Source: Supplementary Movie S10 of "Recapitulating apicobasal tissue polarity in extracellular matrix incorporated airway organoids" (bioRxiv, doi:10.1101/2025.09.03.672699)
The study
The authors build airway organoids from human bronchial epithelial cells combined with microparticles of decellularized human lung matrix. The apical, ciliated side of the epithelium faces outward. They test cell types, ciliary function and tolerance of freezing.

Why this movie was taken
It belongs to the cryopreservation set (Movies S7-10), which covers mature organoids before freezing and 1, 3 and 7 days after thawing. The movie has no caption; from the order it is probably 7 days after thawing, but this is not stated. Organoids were frozen in CryoStor CS10 and kept in liquid nitrogen. Single brightfield panel, no fluorescent marker: the dark, roundish objects are organoids in a flat-bottom well, in medium with HEPES. Coloured lines are computer-drawn tracks of individual organoids; colour only tells tracks apart. The printed clock runs from 00:01 to 05:00 (min:s), about 1 s per frame. The white scale bar has no printed length; the matching figure gives 500 µm.

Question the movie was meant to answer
Do the organoids move over the surface at this time point, and if so, how and how far?

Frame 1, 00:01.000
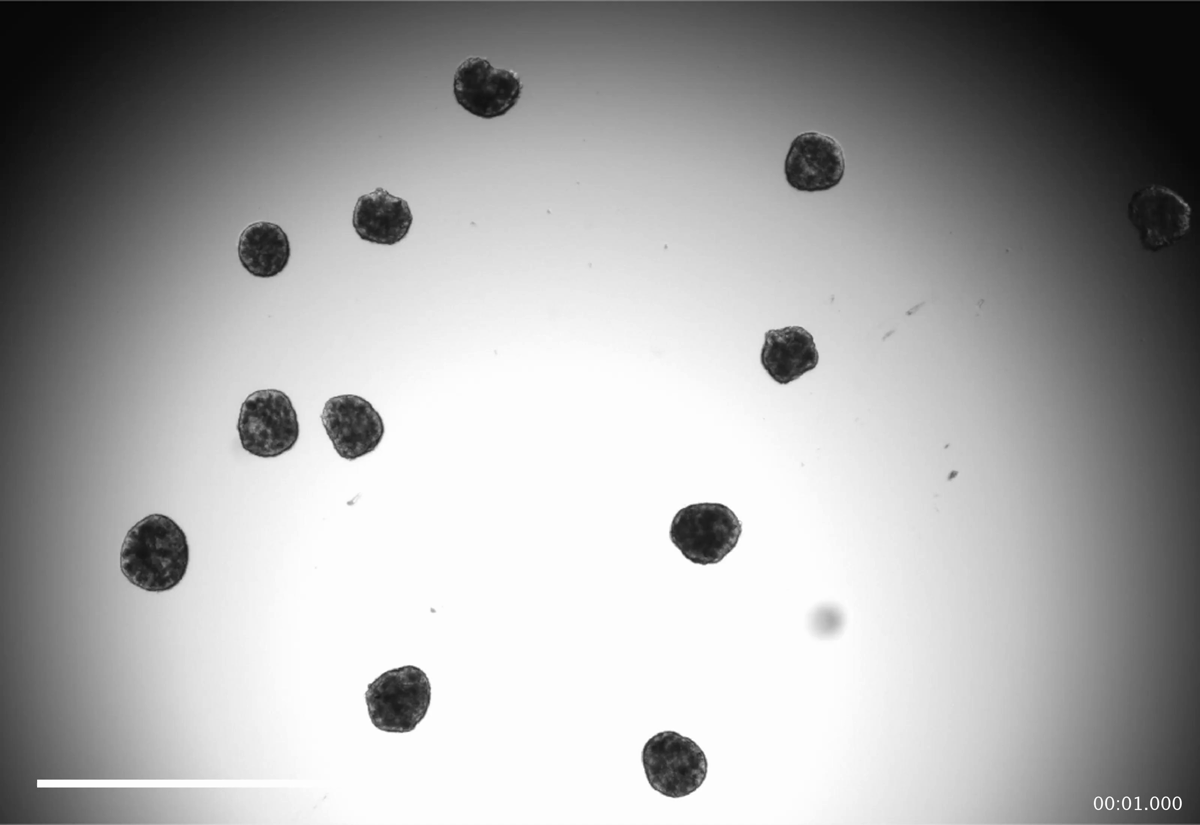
Each of these twelve organoids is a small ball of human bronchial epithelium built around fragments of decellularized lung matrix. The matrix probably gives the cells a basal surface to hold inside, so their apical, ciliated faces point out into the medium. In the airway, multiciliated cells beat in coordinated, asymmetric strokes that drive fluid and mucus along a fixed wall. On a free-floating or loosely resting ball, the same strokes should push the organoid itself. Net force would move it, net torque would spin it, and opposing or uncoordinated patches would cancel. Motility therefore reports on ciliary beating, its arrangement over the surface and attachment to the well, and here it tests whether that machinery works after freezing, probably a week after thaw.

At this first second the organoids lie separate, most with smooth, continuous outlines and dense, mottled interiors, so the epithelium looks largely cohesive, with little loose debris between them. They are about 80 to 110 µm across, taking the scale bar as 500 µm. Several are notched or bumpy, which probably reflects uneven packing of cells and matrix and could bias their paths. Cilia are not resolved, and one frame cannot show whether anything is moving; no tracks are drawn yet.

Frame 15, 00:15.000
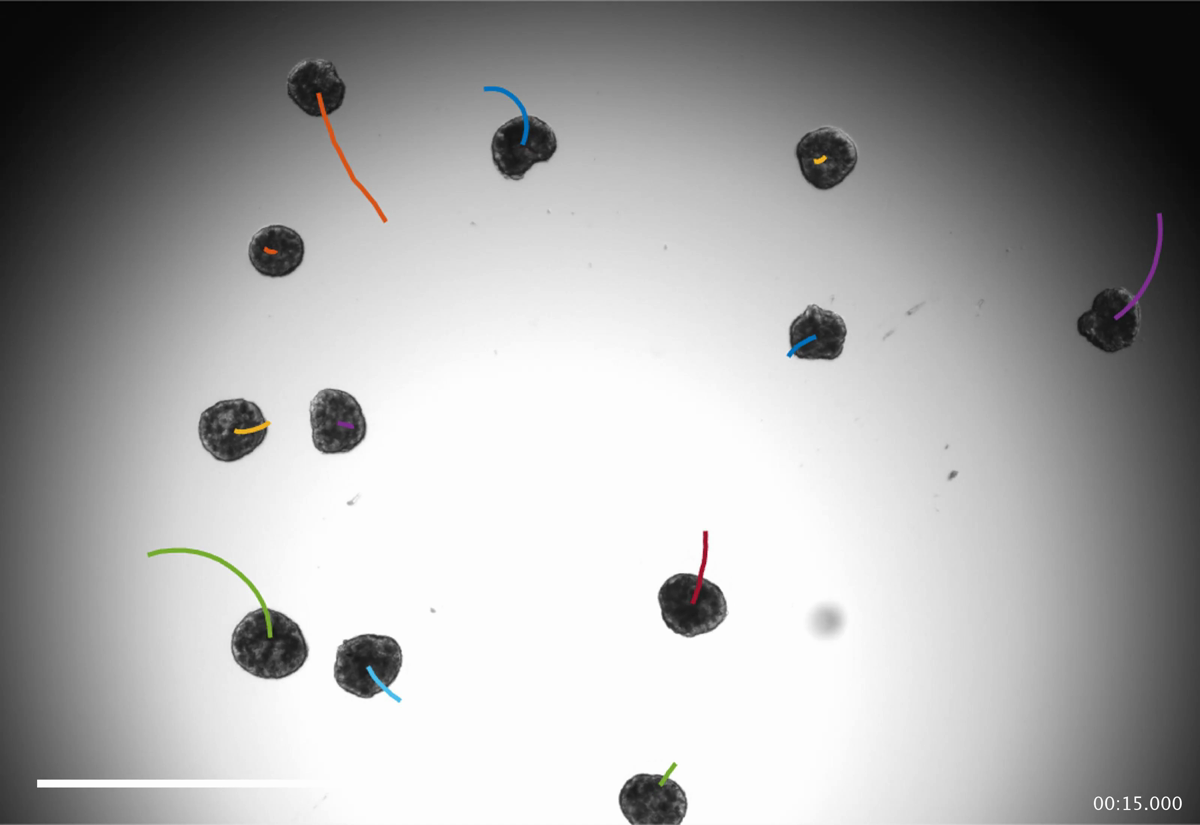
The organoids are propelling themselves, and each takes its own course. In 14 s the largest one travels more than two of its own diameters along a smooth arc, at about 17 µm/s. A smaller one swims almost straight toward the field edge nearly as fast, while three others shift by less than a third of a diameter. Neighbours head in different directions and specks on the well floor stay put, so a common current cannot easily explain this. Beating cilia are the likely motor, though they are not resolved.

The notched organoid shows how the paths bend: its notch swings clockwise from the top to the lower side as its heading turns the same way. The lobed organoid near the edge does likewise, so thrust seems roughly fixed to the body, with torque steadily rotating it. Most clearly curved paths turn clockwise in this view, perhaps because of a shared bias in ciliary beating or drag against the well floor. Slow organoids may have fewer active cilia, opposing patches or some adhesion.

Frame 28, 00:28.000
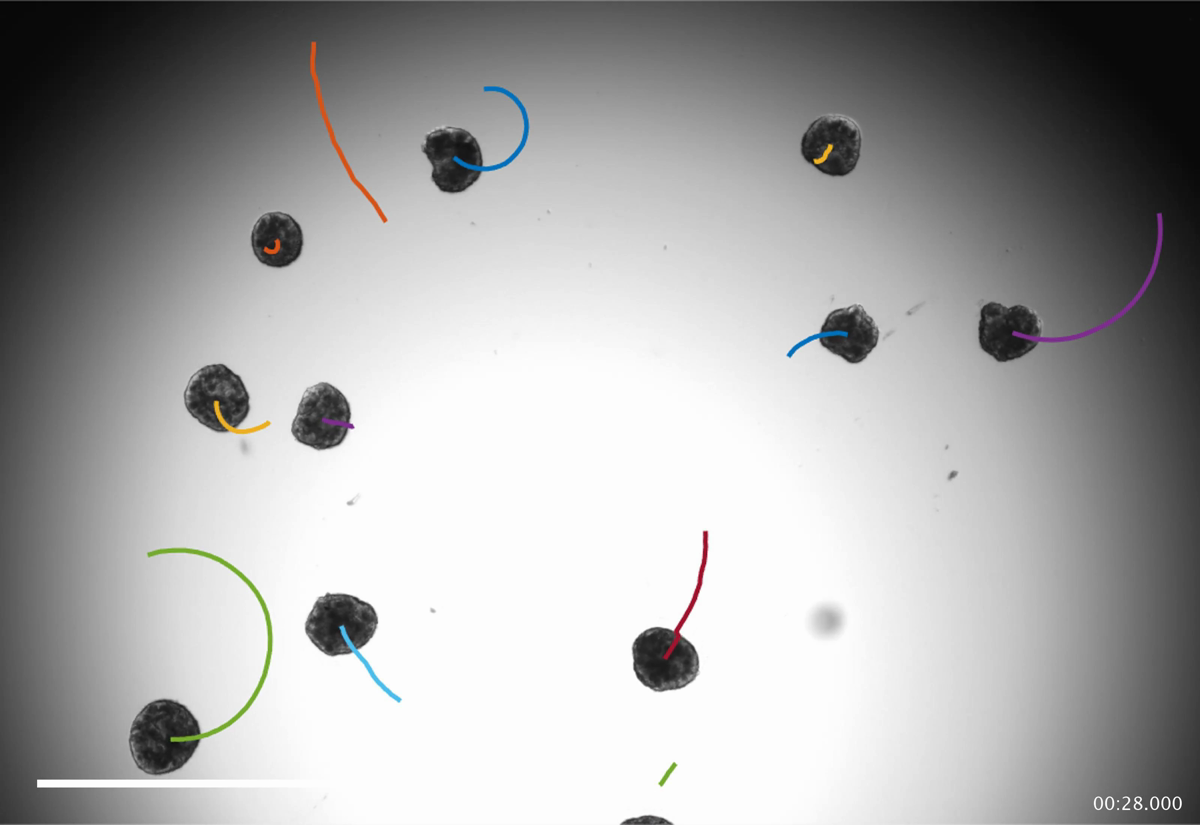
The organoids keep propelling themselves, and the fast ones hold nearly constant speed and curvature, so their motors deliver steady net thrust and torque. The largest covers about another two diameters and has now traced roughly half a circle in 27 s, turning about as far in this interval as in the first. Most likely the cilia on each organoid beat continuously, with a fixed arrangement of active patches setting its circle.

The notched organoid supports this: its notch swings from the lower side to the front-left as its heading turns with it, and the lobed organoid's cleft rotates clockwise too. Two slow organoids, however, hook anticlockwise. That weakens the idea of a bias shared by all, and suggests each organoid's own cilia layout or shape matters, although slow paths are more easily deflected. Another organoid has gone from drifting sideways to a tight clockwise turn, leaving a speck behind that stays put, which argues against flow. One organoid has left the field and another is leaving.

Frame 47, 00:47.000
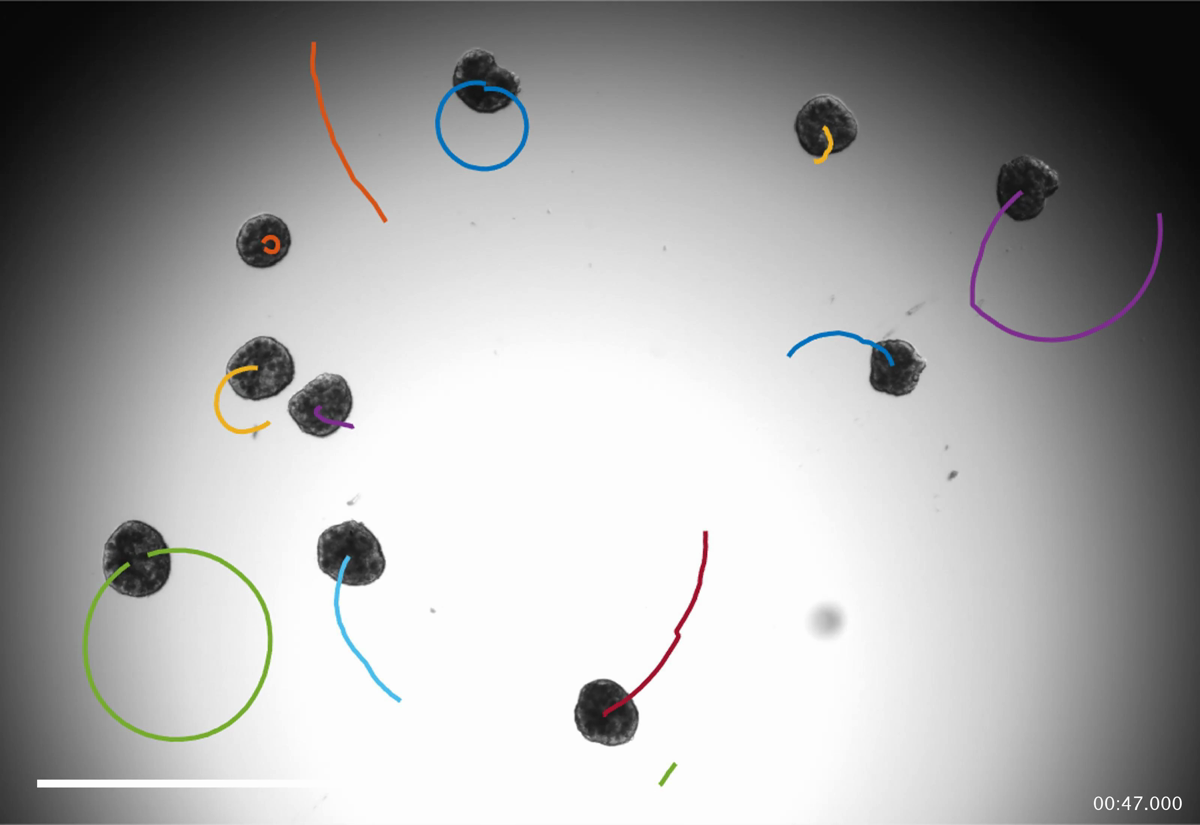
Two organoids have now closed their loops, showing that cilia-like propulsion can repeat with little drift. The largest and the notched organoid both return almost to their starting points after about 47 s. The largest follows a circle about twice as wide, so it travels about twice as fast while turning at a similar rate. The notched body also turns about once per lap, its notch returning near its starting orientation. This strengthens the case for body-fixed thrust and torque, probably from a stable layout of active cilia, although floor drag could contribute to the turning.

The lobed organoid is less regular: it slows briefly, then veers sharply clockwise and recovers its speed. The kink falls beside a faint speck that stays fixed on the floor, so a passing snag is likely, and its propulsion clearly continues. The loose speck uncovered earlier behind the clockwise-turning organoid now drifts roughly 20 µm after it while fixed specks stay put, which suggests a local, cilia-driven flow rather than a general current.

The smallest organoid nearly completes a tiny anticlockwise loop, and another slow one keeps curving that way. Such persistence makes random deflection less likely and favours organoid-specific handedness.

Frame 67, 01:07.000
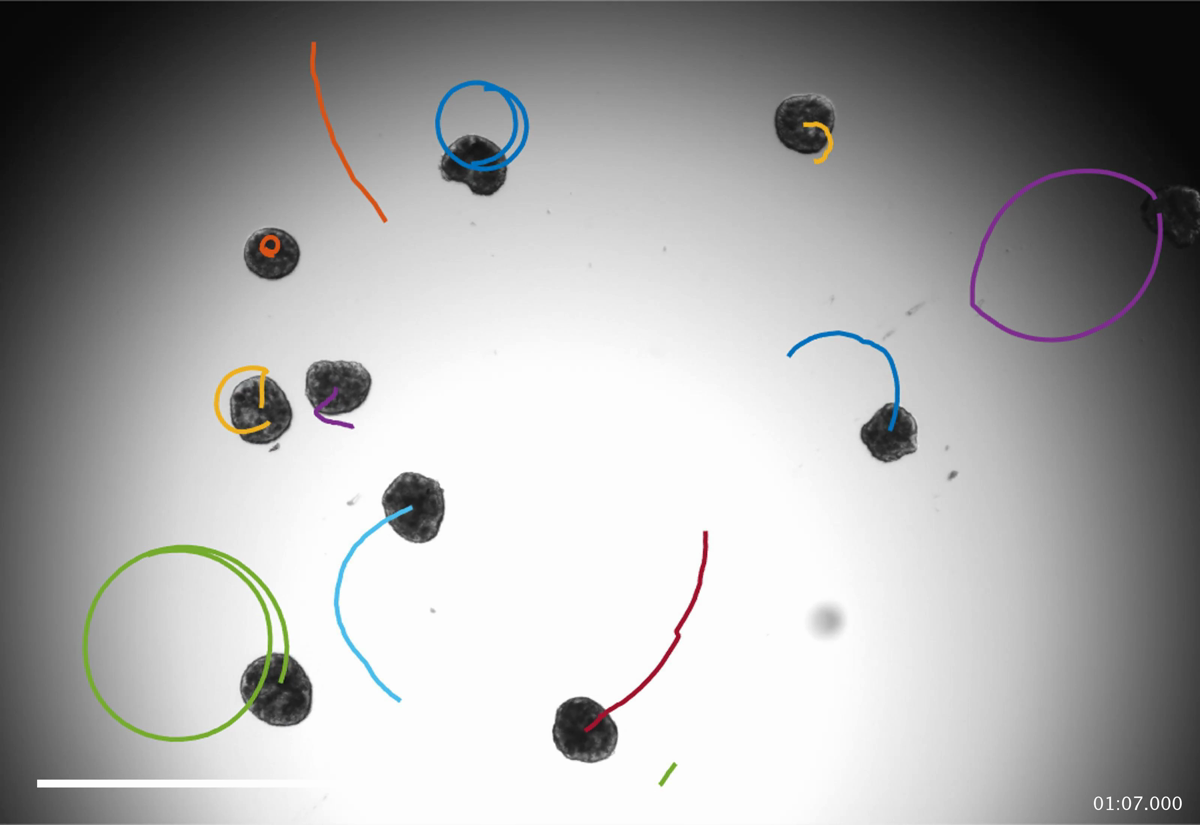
The steady organoids keep repeating their circles, while others show that contact can interrupt or redirect the same propulsion. On their second laps the largest and notched organoids run at about the same pace, the notch again turning with the heading. Their circles shift in opposite directions, which argues against shared flow. The lobed organoid also crosses its starting point as it reaches the field edge, despite its earlier kink.

One slower organoid, circling clockwise, comes within a sliver of its neighbour, drops to about a third of its pace, then turns sharply and heads away. Touch, or fluid driven between the two surfaces, probably redirected it. As it advances, the loose speck that had been drifting after it is pushed ahead and rotates, so it can be moved by the surface or by local ciliary flow.

The organoid at the lower edge stays almost still for about 13 s, then moves off again, favouring a reversible snag over lost motility, although a temporary drop in ciliary drive is possible.

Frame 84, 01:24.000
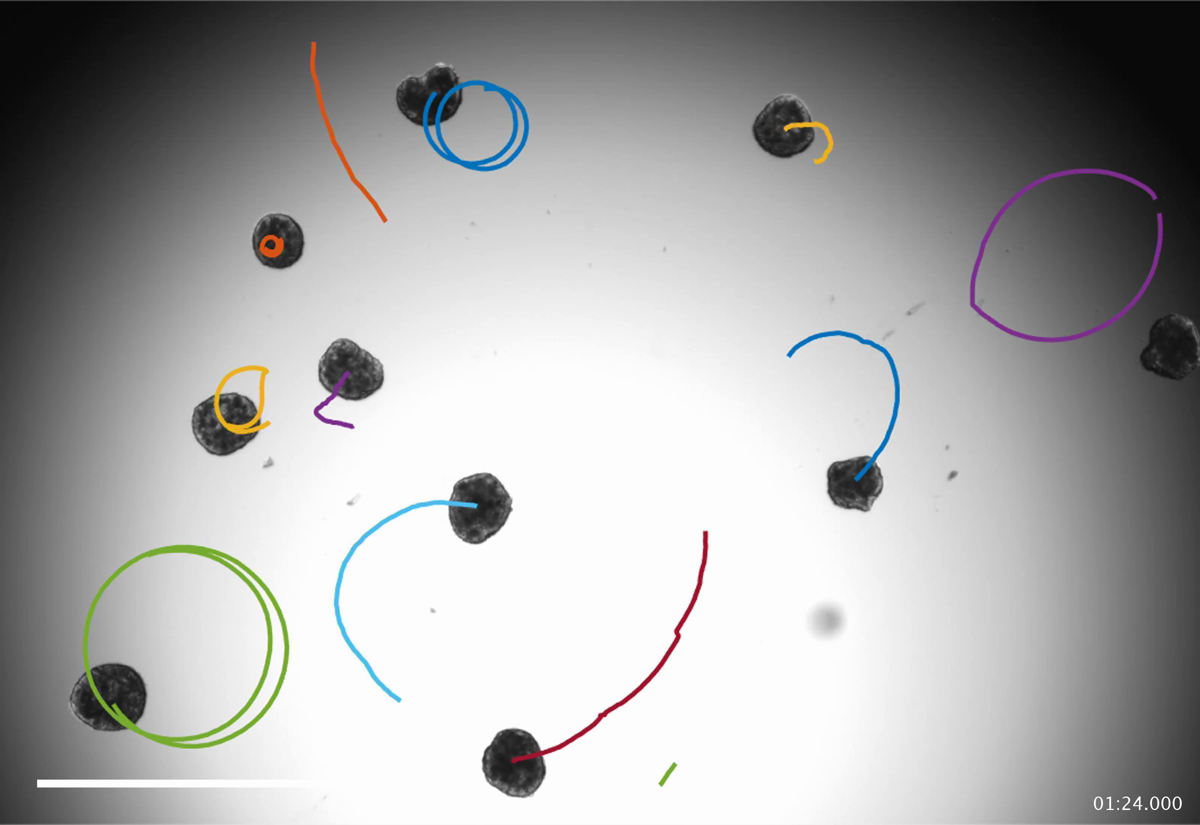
The organoids that had been disturbed are swimming again, so their propulsion outlasts brief obstructions. The organoid that stalled near the lower edge now advances at a steady pace, which favours a reversible snag over failing ciliary drive. The one redirected beside its neighbour resumes its clockwise turn and crosses its own starting point, while the neighbour keeps moving away. The contact therefore seems to have changed its course without resetting its turning bias. The speck it displaced rotates further, then settles once the organoid turns away, consistent with local ciliary flow or a push rather than a general current.

The lobed organoid slips partly out of view, then comes back lower along the same edge, as expected if it is still circling clockwise. Its track has ended, but its motility has not.

The largest and notched organoids hold their pace. The smallest appears to begin another anticlockwise lap, and the other anticlockwise swimmer keeps bending, by about 40° in these 17 s, much as before. Both therefore hold the same handedness.

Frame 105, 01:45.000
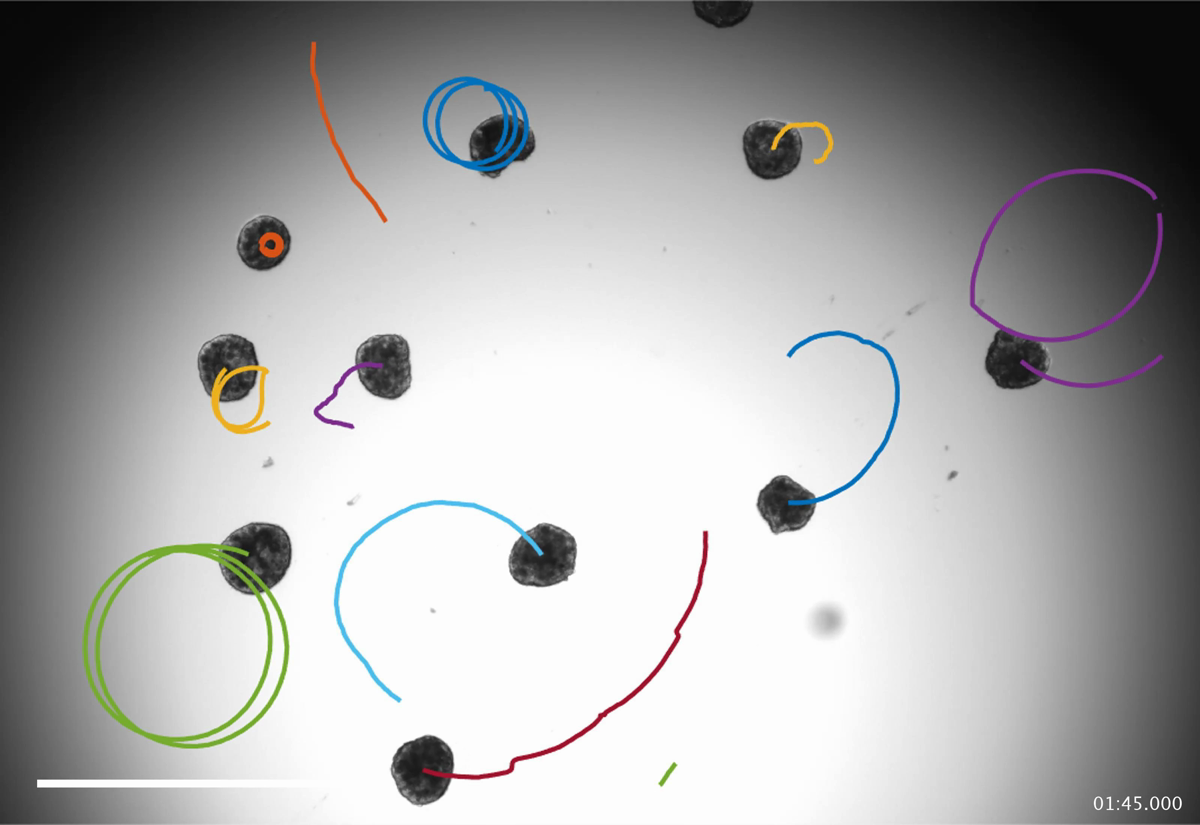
Nearly every organoid still in view keeps its own turning habit, so the propulsion behaves like a stable property of each body. Finishing their second laps and starting their third, the largest turns a little under half a circle in 21 s and the notched one about half, close to their earlier lap times. That suggests ciliary drive, if it is the motor, has not weakened. The lobed organoid swims back in and continues clockwise, confirming that its motility persisted out of view.

Both anticlockwise swimmers keep their sense as well: the smallest is on its second lap and the other bends by a further 50° or so. Opposite senses on the same floor argue that cilia layout or body shape sets direction, with drag secondary.

The redirected organoid starts another clockwise lap, and its former neighbour now also turns clockwise, its long axis rotating with its heading. The organoid near the lower edge sidesteps briefly, then advances steadily, again consistent with a snag. Another organoid enters at the upper edge; whether it is one that left earlier is unclear.

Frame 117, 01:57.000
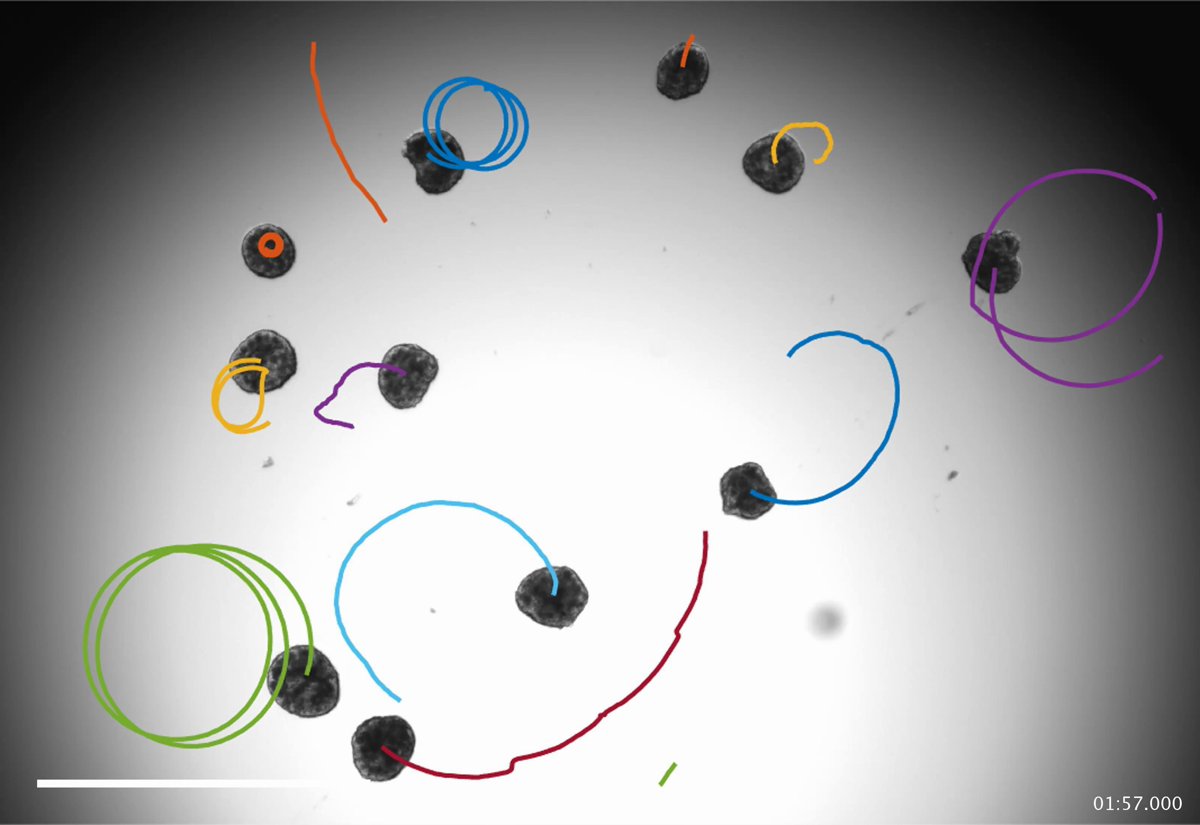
Organoids that crossed or re-entered the field are still driving themselves. The one that came in from the upper edge is now fully in view, moving at roughly the pace of the notched organoid, so its motility is sustained too. Its heading swings from mostly sideways to inward, an anticlockwise bend. If that persists, anticlockwise turning is not confined to slow swimmers, so body-specific cilia layout or shape would explain handedness better than random deflection.

The lobed organoid passes smoothly beside the place where its first lap kinked, its cleft rotating with its clockwise heading. That fits a passing snag better than a recurring fault in its propulsion.

The largest organoid keeps its speed, but its loop shifts again toward the centre of the field, so its orbit drifts gradually, perhaps through slightly uneven thrust or floor drag. It is converging with the organoid from the lower edge. While more than half a body width still separates them, that smaller swimmer eases from about 7 to 5 µm/s and nearly stops turning. Flow driven ahead of the largest probably opposes it without touch, though floor drag could add.

